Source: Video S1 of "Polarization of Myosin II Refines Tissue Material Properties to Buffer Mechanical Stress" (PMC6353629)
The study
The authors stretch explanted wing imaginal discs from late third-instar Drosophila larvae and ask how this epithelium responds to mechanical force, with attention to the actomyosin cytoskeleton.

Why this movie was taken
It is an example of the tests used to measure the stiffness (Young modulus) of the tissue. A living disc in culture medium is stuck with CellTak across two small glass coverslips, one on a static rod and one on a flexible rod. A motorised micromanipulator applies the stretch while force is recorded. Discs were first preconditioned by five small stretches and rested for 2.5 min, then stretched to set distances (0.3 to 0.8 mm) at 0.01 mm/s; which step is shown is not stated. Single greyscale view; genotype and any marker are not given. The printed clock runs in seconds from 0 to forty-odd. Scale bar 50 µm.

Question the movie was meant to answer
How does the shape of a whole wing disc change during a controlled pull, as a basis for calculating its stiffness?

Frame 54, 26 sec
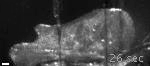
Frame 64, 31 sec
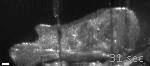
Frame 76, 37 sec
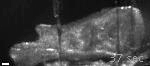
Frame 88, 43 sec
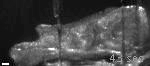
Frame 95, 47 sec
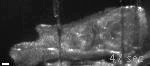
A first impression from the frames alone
A transverse crease becomes clearer while the tissue is pulled. Seen: a curved dark band across the pull becomes more distinct in the middle of the span from about 34-38 s, persists to maximum extension and keeps its contrast through the slight return. Established: tension should open folds lying across it. Inference: it may be a hinge fold held shut by apical or basal constriction or matrix, a groove between two tissue layers, or a thin band starting to neck. A persistent fold would mean the unfolding reserve is still not used up at a gap more than four times the starting one.

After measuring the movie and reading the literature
A dark band appears across a stretched disc
In one fly wing disc pulled to about four times its starting gap, a dark curved band appears across the middle about halfway through the pull; the tissue there seems to stretch more than the tissue on either side, so an opening hinge fold or thinning strip is likelier than a fold held shut, but no depth view exists to tell.

The test that would name this band, an optical cross-section, cannot be made from this movie. What follows is one band in one disc.

The disc is glued across two coverslips and pulled until the gap grew from 15 to 65 pixels, 4.3-fold. The first reader saw a curved dark line across the middle sharpen late. It is real and belongs to the tissue: it stays at 0.51-0.57 of the way across the gap. Its contrast rises from 0.05 at frame 49 to 0.12 at frame 57 and 0.32 at frame 89, then holds near 0.30 during a very small return. It starts at about 26-28 s, earlier than the reader noticed, lower half first. It is the deepest dark path in 4 of 4 late frames tested, but not earlier, and a ridge map shows it among many dark valleys. No focus drift was detected.

The reader offered a hinge fold held shut, a groove between layers, or early necking, and inferred that folding reserve remains. The held-shut version is weakened, not excluded. Tissue spanning the band lengthened 1.29-1.81-fold, more than the tissue on its left (1.01-1.22) and right (1.06-1.23) in 9 of 9 tracking settings, whereas a locked fold should lengthen less. Against this, it beats the whole-gap stretch (1.39) in only 4 of 9 settings, tissue beside the left coverslip stretches as much, and the deepening line could itself bias the tracker. The extra stretch eased later, which fits an opening fold or thinning strip better than runaway necking. The link between local stretch and dimming is not significant.

The source paper prints this disc in Fig. S1B, where a mid-span dark zone is faintly visible but unmarked. Its Methods use one averaged depth of 50 micrometres; the passages and panels I checked do not treat uneven strain. None of the five other movies shows a whole-disc pull. The closest known result already says that folds between pouch and notum stretch more than the rest of a pulled disc (PMC3808387), and three folds there are standard anatomy.

So the band is confirmed, its cause is untested, and an unused unfolding reserve is not shown. The likeliest reading is ordinary: the folded hinge gives more than its neighbours. What may be new is only the late appearance, near three times the starting gap, in this single disc.

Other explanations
(a) Local thinning or early necking of a strip without a fold. For: the same extra stretch and darkening. Against true necking: the extra stretch slows rather than runs away. Cannot be separated from an opening fold. Probability 0.25.
(b) A fold held shut by constriction or matrix (the reader's first idea). Against: the tissue spanning it stretched more than both neighbours in 9 of 9 settings, and its material was bright early on. Neither excludes it: a tightly closed crease narrower than about 7 um could be invisible early and sit locked inside a stretching strip. Probability 0.1.
(c) A groove between columnar and peripodial layers, or one layer sliding over another. Not tested; single greyscale view. Probability 0.1.
(d) Optical effect: illumination fall-off, surface slope or tilt. The right pad dims from 114 to 86 as it moves, so part of the absolute dimming is illumination; the contrast is measured against both shoulders and the focus controls are steady, but a slope change would look the same. Probability 0.1.

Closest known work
PMC3808387 (2013; opened, passages read): same organ and the same kind of pull between a fixed and a spring-mounted glass. A legend notes that folds between pouch and notum 'have been stretched, leading to a larger stretching in this part of the tissue'. Same: the folded region gives more than the rest. Left as new: a far larger extension (4.3-fold gap against strain 0.19) and a time course in which one dark band appears late, in one disc.
PMC6218478 (2018; opened, passages read): three stereotyped hinge folds, lost under collagenase; no pulling in the passages read.
PMC6838681 (2019; opened, passages read): fold positions and growth model; no pulling in the passages read.
Seven searches returned no paper on a transverse band appearing under a large pull in a disc; the index covers titles and abstracts of open papers only.

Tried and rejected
Fixed dirt or coverslip edge: rejected, the band moves with the tissue. Focus drift: no matching change in edge contrast or spot width. Global dimming alone: rejected, the band darkens relative to both shoulders.
Results against or neutral to my reading: Hessian ridge map does not single out the band; earlier dark paths elsewhere were as deep as its mid-pull contrast; band gauge exceeds the whole-gap stretch in only 4 of 9 settings; gauges beside the left coverslip stretch as much; stretch against brightness not significant; band width at half depth too noisy, 2.5-5.75 px, to tell opening from uniform stretch. The return phase (2 px) is too small to test reversibility. Not run: optical sections (impossible here), a synthetic control of the tracker.

